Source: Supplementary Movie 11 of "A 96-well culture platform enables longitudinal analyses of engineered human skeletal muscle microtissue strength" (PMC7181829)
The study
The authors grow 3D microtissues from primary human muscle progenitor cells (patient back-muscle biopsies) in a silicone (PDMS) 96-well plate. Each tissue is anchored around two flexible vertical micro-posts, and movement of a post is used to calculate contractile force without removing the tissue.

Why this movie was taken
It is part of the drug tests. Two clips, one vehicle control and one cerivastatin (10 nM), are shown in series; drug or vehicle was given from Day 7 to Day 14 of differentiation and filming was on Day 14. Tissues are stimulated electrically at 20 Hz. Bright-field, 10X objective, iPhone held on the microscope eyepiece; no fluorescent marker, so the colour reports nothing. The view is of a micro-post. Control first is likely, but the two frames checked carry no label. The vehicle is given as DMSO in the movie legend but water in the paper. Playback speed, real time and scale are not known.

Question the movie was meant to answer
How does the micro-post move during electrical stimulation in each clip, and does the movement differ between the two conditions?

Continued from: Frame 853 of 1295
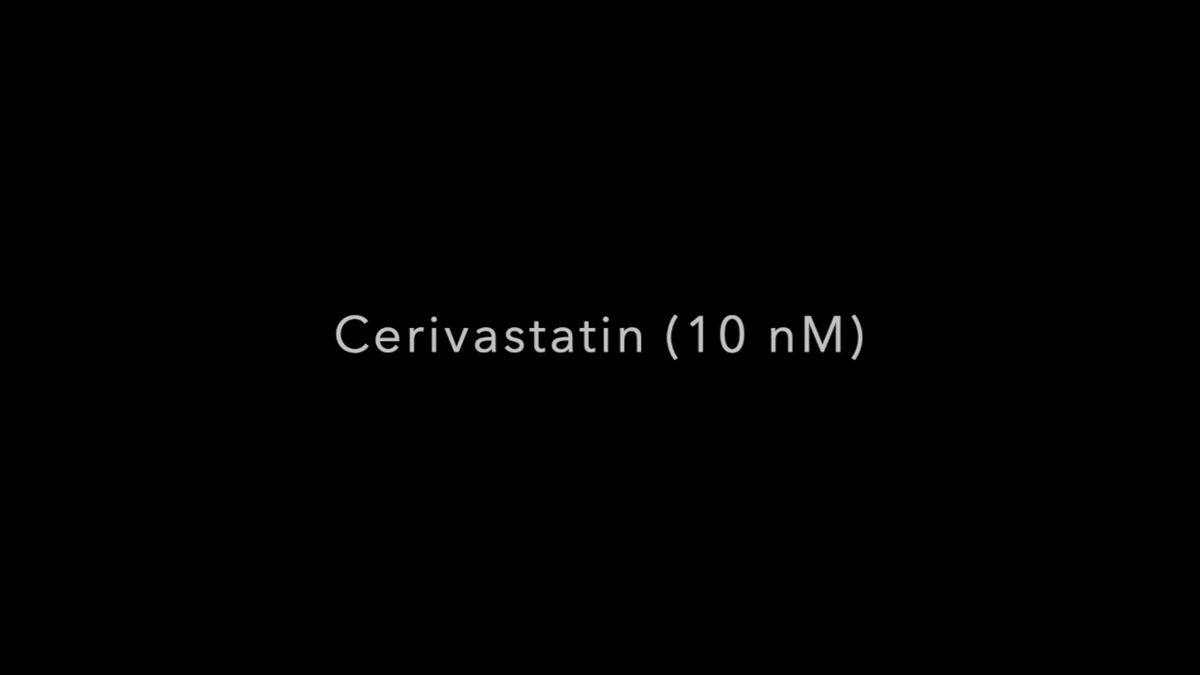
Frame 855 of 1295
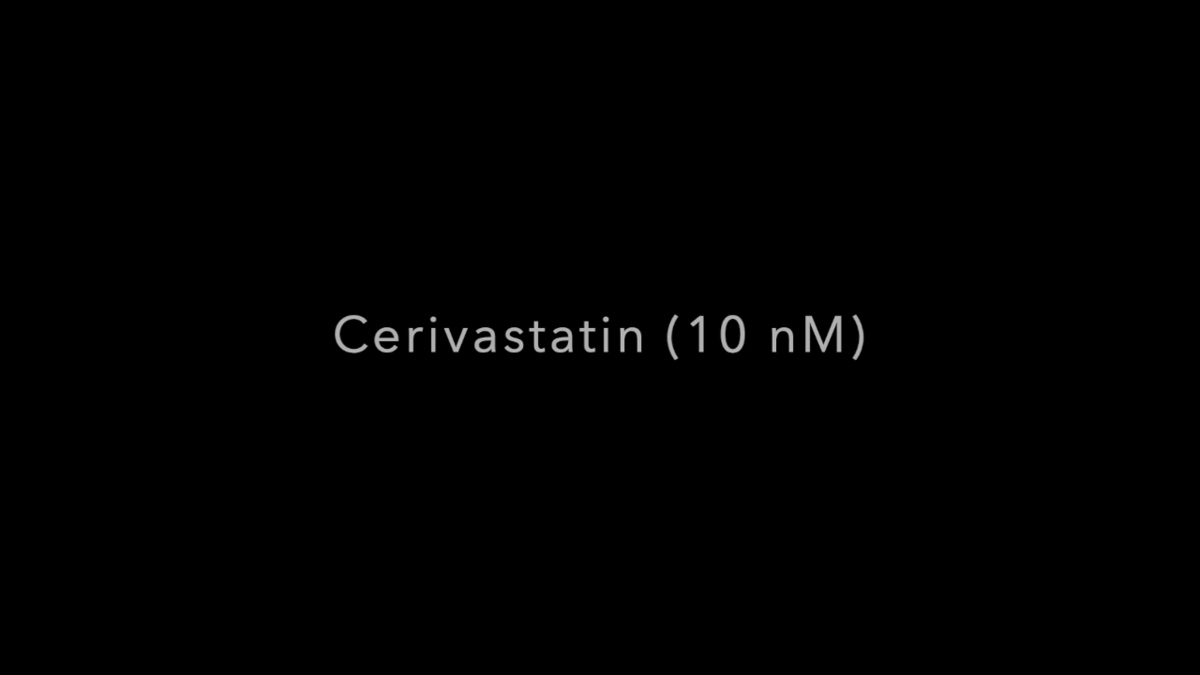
The cerivastatin-treated muscle is still not in view. Only the title card's fade has advanced, so this interval shows no contraction, recoil or resting post position, and it leaves the comparison with the control and all earlier predictions where they stood.

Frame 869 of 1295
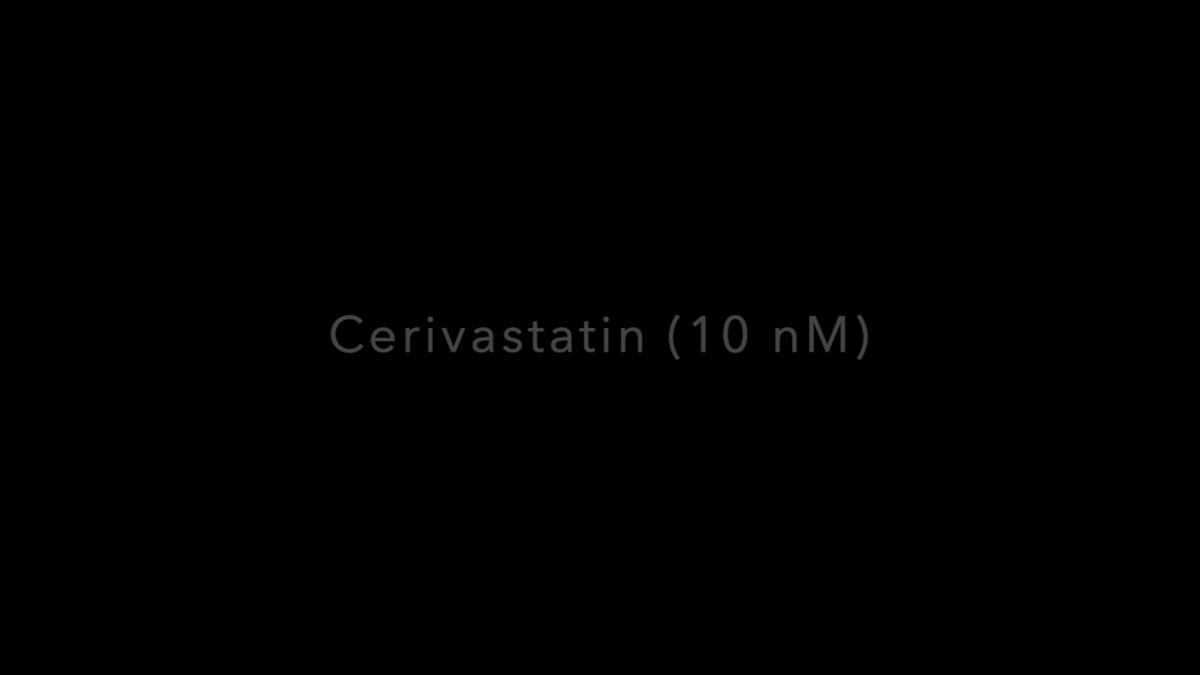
The cerivastatin-treated muscle has still not come into view. The title card has faded almost to black, so this interval shows no contraction, recoil or resting post position and says nothing about the drug's effect. The control's five pulls and small twitches remain the only contractile behaviour this movie has shown, and the earlier predictions are still untested.

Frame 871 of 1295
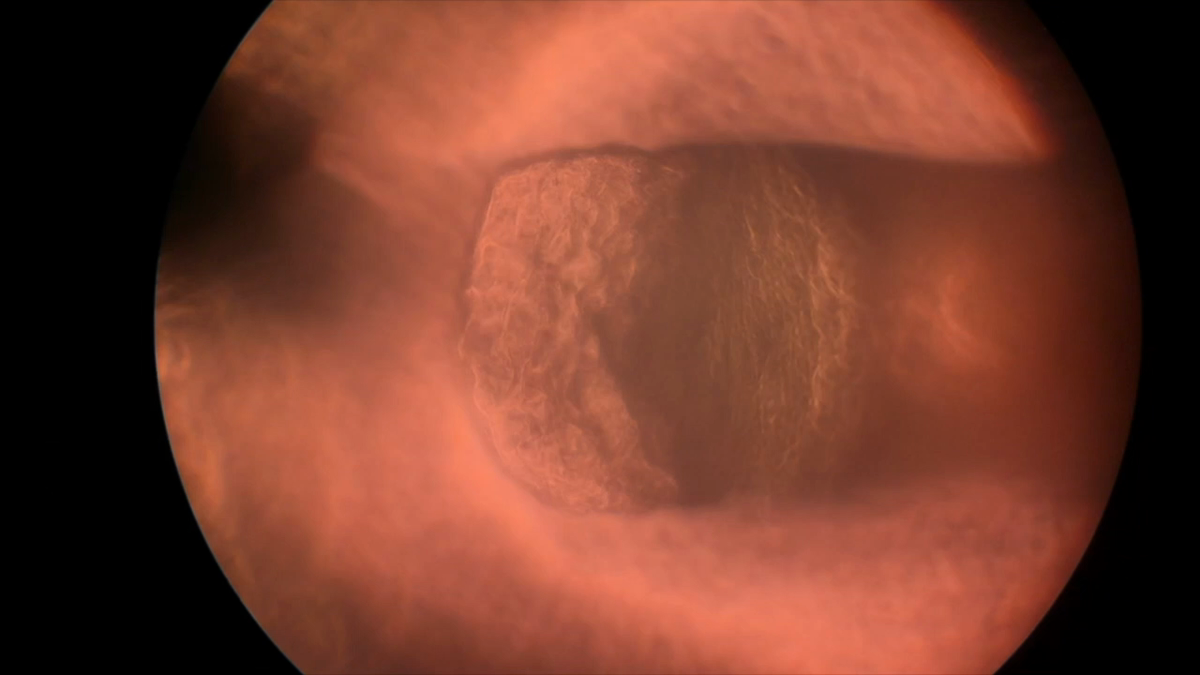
The cerivastatin-treated muscle is now in view and apparently still anchored at its post after a week of drug, so this tissue has probably not detached or snapped. A coarse, wrinkled layer covers one side of the post end. Across a dark gap lies a finely streaked zone, and a darker, straight-sided band continues beyond it. By analogy with the control, that band is probably the tissue body running toward the partner post, and the coarse layer on the far side may be muscle looped around the post. The finely streaked zone lies where the control post shows its wrinkled face, so it is probably the post's own surface rather than aligned myotubes; no striations are resolved.

The post end and the band beyond it are both about as wide as in the control, so magnification looks the same and the tissue has not obviously shrunk. An attached tissue does not mean healthy myotubes, because matrix alone could hold it in place. No contraction or recoil has been shown yet, so this position is a provisional reference, possibly rest, for any pulls that follow. No playback speed is shown yet for this clip.

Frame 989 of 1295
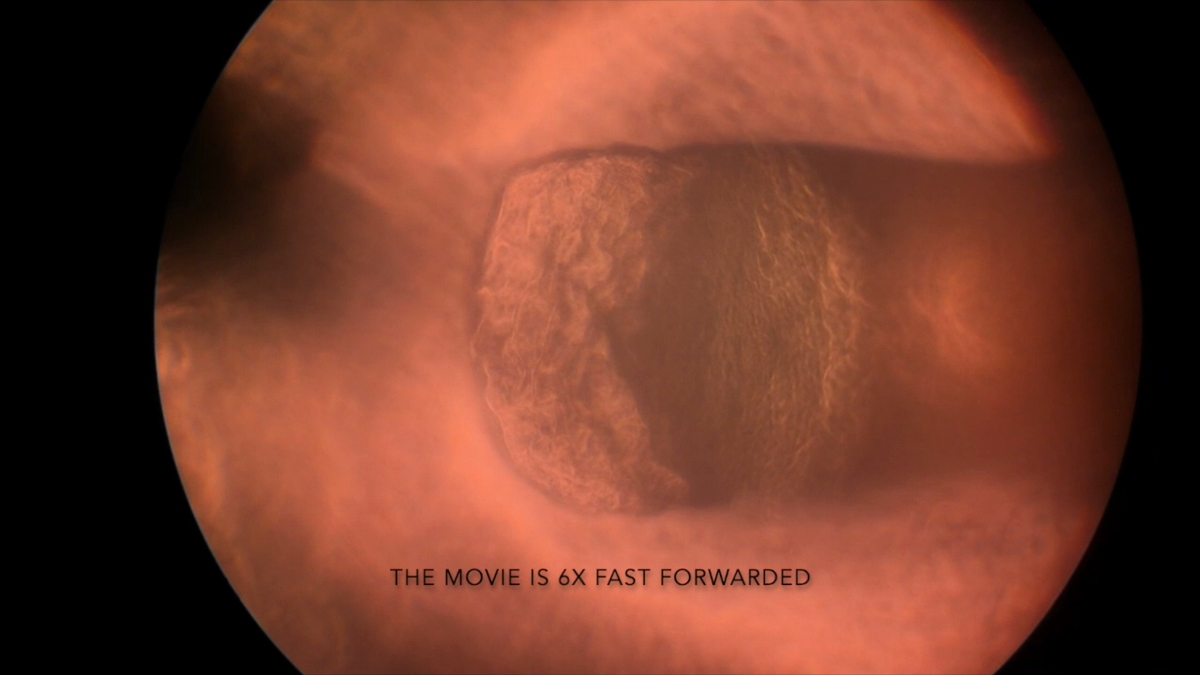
The cerivastatin-treated muscle can still pull on its post, so a week of drug has not abolished excitation or cross-bridge force. The post end holds its place very steadily for most of this interval, then moves abruptly toward the partner and by the current frame has almost levelled off, about 3% of its width from rest. The coarse layer, dark gap and streaked zone shift together, while the surrounding well stays put, which argues against movement of the whole view. A change this abrupt after a steady rest fits stimulated calcium release better than slow tightening of matrix, although no stimulus marker is shown.

This weakens the prediction of near-total myotube loss or inexcitability. The pull has the control's form, a fast rise and then a slow climb, but is less than a third as large as the control's first pull. Similar magnification and the same 6× playback make the two comparable, so reduced active force is the likely reading, unless the tissue sits lower on this post. The starting position now looks like rest.

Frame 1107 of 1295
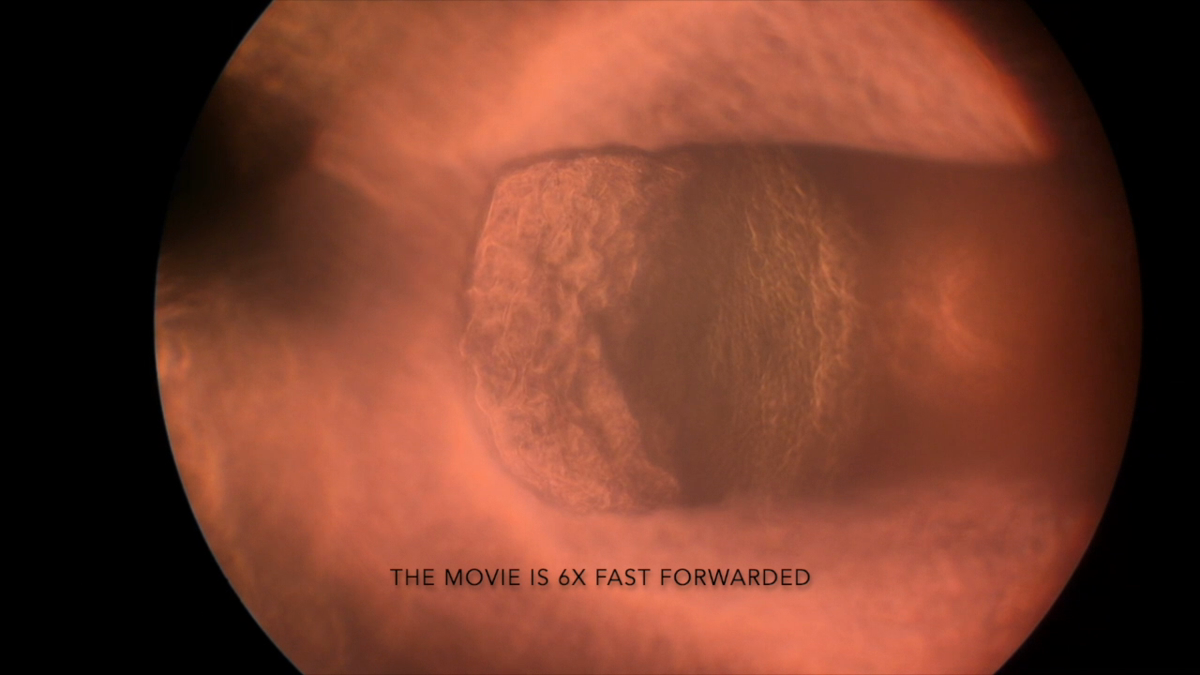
The cerivastatin-treated muscle completes its first pull and makes a second whole one. The post end recoils nearly to rest, is abruptly drawn in again to about 3% of its width, the same extent as before, and recoils once more; by the current frame it is close to rest. The coarse layer, dark gap and streaked zone travel together while the surrounding well stays put. Full, repeatable pulls fit paced, fused contractions, with falling calcium, cross-bridge detachment and post recoil between them.

Each pull is about a third of the matching control pull, but its timing is much the same: the post falls to half its excursion over a similar stretch of the movie, and pulls recur at a similar interval. Slowed calcium reuptake or ATP shortage would be expected to prolong the recoil, so the data do not favour those.

Less contractile protein or fewer responding myotubes could explain a small pull with normal shape, as could weaker calcium release. The second pull is as large as the first, so there is no sign of early fatigue. Differences in tissue height on the post could still mask force.

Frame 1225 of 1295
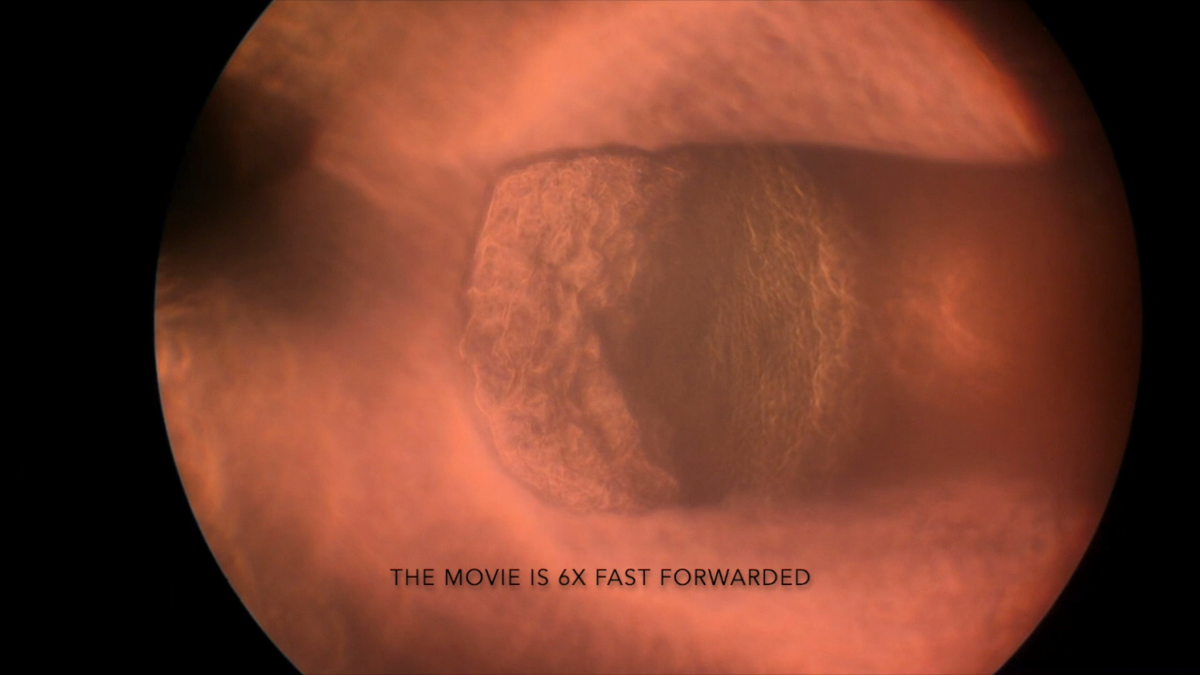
The cerivastatin-treated muscle makes two more full pulls in this interval and returns close to rest after each. The post end is drawn toward the partner to about 3% of its width, recoils, is drawn in again almost as far, and ends within a fraction of a percent of its starting place. Its coarse layer and streaked zone move together while the well stays put.

The regular spacing, close to the control's, fits repeated 20 Hz trains. The muscle therefore responds to each stimulus; it is weak rather than silent. These pulls are about a third of the control's third and fourth pulls, and recoil takes about as long, so the active force is scaled down without an obvious change in contraction or relaxation speed.

The excursions have shrunk slightly since the first pull, by about a tenth, which is no more than the control lost over four pulls. Faster fatigue is therefore not evident. The rests between pulls are smooth, without the small additional twitches seen in the control. Less contractile protein, weaker calcium release or fewer excitable myotubes could each explain the weakness, and one tissue per condition cannot establish a drug effect.

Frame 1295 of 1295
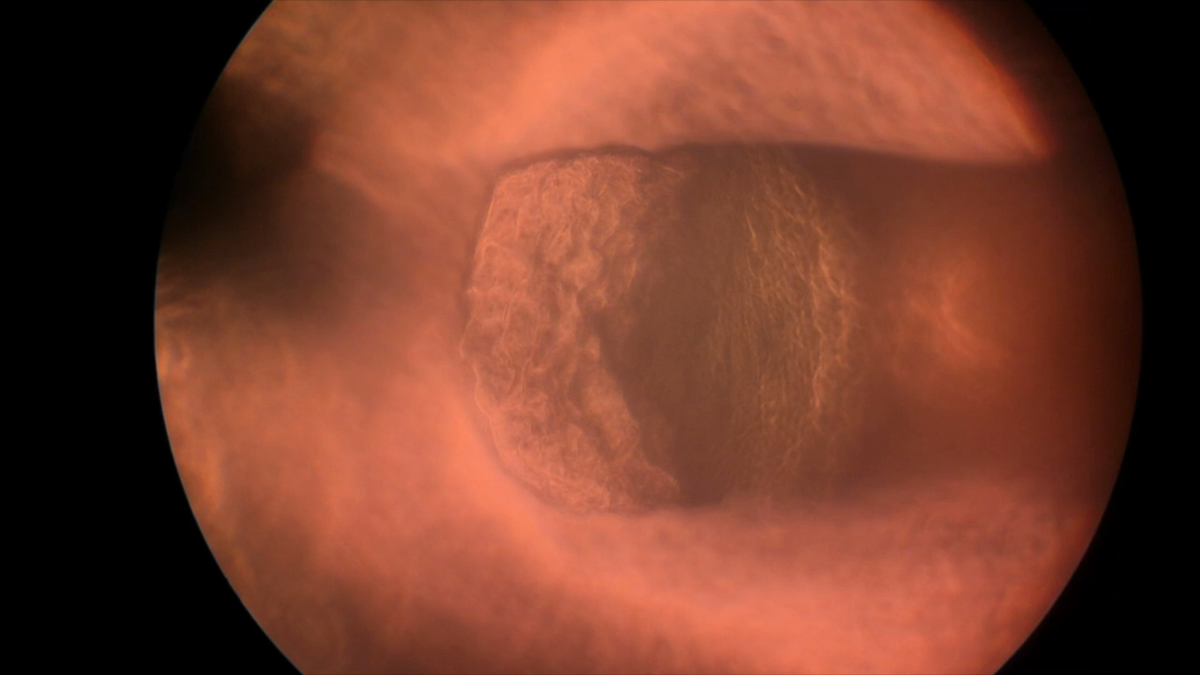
The cerivastatin-treated muscle makes its fifth weak pull and relaxes before the movie ends. The post end shifts toward the partner by nearly 3% of its width, rising fast and then slowly to a single rounded peak, and recoils. Its coarse layer and streaked zone move together while the well stays put. At the end it is within 0.3% of its width of the starting place and still settling, so relaxation is almost complete.

Excitation, cross-bridge force and relaxation therefore persist after a week of drug, and the tissue answered five times at a regular spacing, as the control did. All five pulls are about a third of the control's. They recoil over a similar stretch of the movie and shrink by about an eighth over the series, against about a fifth in the control. That pattern favours reduced active force over lost excitability, slowed calcium reuptake or faster fatigue.

Less contractile protein, weaker calcium release or fewer responding myotubes could each be responsible. With one tissue per condition, and tissue height on the post unknown, this illustrates a drug effect but cannot establish one.

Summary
Patient-derived myotubes, held between two flexible posts, turn electrical stimulation into force. Calcium release lets myosin pull on actin, which bends the post; calcium reuptake and post elasticity then restore it. The opening titles announce a 20 Hz tetanus and label the first clip as control tissue. Times are frame numbers, because the frame rate is unknown; captions give 6× playback in both clips.

The control rested from 361 to about 400, then made five pulls starting near 403, 469, 541, 601 and 676. The post moved about 10% of its width in the first pulls and about 9% in the last. Measured from each starting place, the excursion fell by about a fifth. Small extra twitches, each under 1% of the post's width, appeared between pulls from about 532 onward. The cerivastatin title card followed from about 753 to 869.

The treated tissue appeared at 871, still anchored, and rested until about 970. It also made five pulls, starting near 972, 1038, 1107, 1170 and 1236, each about 3% of the post's width, and recoiled nearly to rest after each. Fused 20 Hz contractions probably explain the large pulls in both tissues, although no stimulus marker is visible.

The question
In both clips the post moves toward its partner and springs back five times, at similar intervals. The movement differs mainly in size: the treated pulls are about a third of the control's. Rise and recoil take a similar number of frames, and the treated pulls do not fade faster. Contractility appears scaled down rather than abolished or slowed. Weakness agrees with other biopsy-derived human muscle bundles, in which two weeks of cerivastatin lowered tetanic force (PMC4337710).

The post ends look equally wide in both clips, so the magnifications match. Tissue height on the post could still alter displacement, and pulse timing is unmarked. With one tissue per condition, the movie illustrates weaker contraction but cannot measure the drug's average effect or identify its mechanism.

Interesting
1. The treated pulls are small but keep the control's shape and timing, and the dark tissue band is similarly broad in both clips (361, 871). Fewer or less filled myotubes within preserved matrix would do this better than slowed calcium reuptake; weaker calcium release remains possible. Confidence is moderate for the shape and low for the cause. Staining sarcomeric actinin in cross-sections, with calcium imaging, would test it.

2. The control twitched between its pulls (near 535, 598, 655, 670, 727 and 742), whereas the treated tissue was quiet, even though twitches scaled down threefold would have stood out from the jitter. The control may have been spontaneously active, or it may have received stray single pulses. I am confident of the movements but not of their cause. Recording the stimulator output alongside post position, and blocking sodium channels, would separate these.

3. Neither post returned fully during the clip: by the last recoil each was still displaced inward by roughly a tenth of its first pull. The shared proportion suggests viscoelastic lag or slow cross-bridge release that follows the size of the pull, rather than a drug-specific failure to relax. Confidence is low. Longer recordings after pacing, with and without myosin inhibition, would distinguish them.

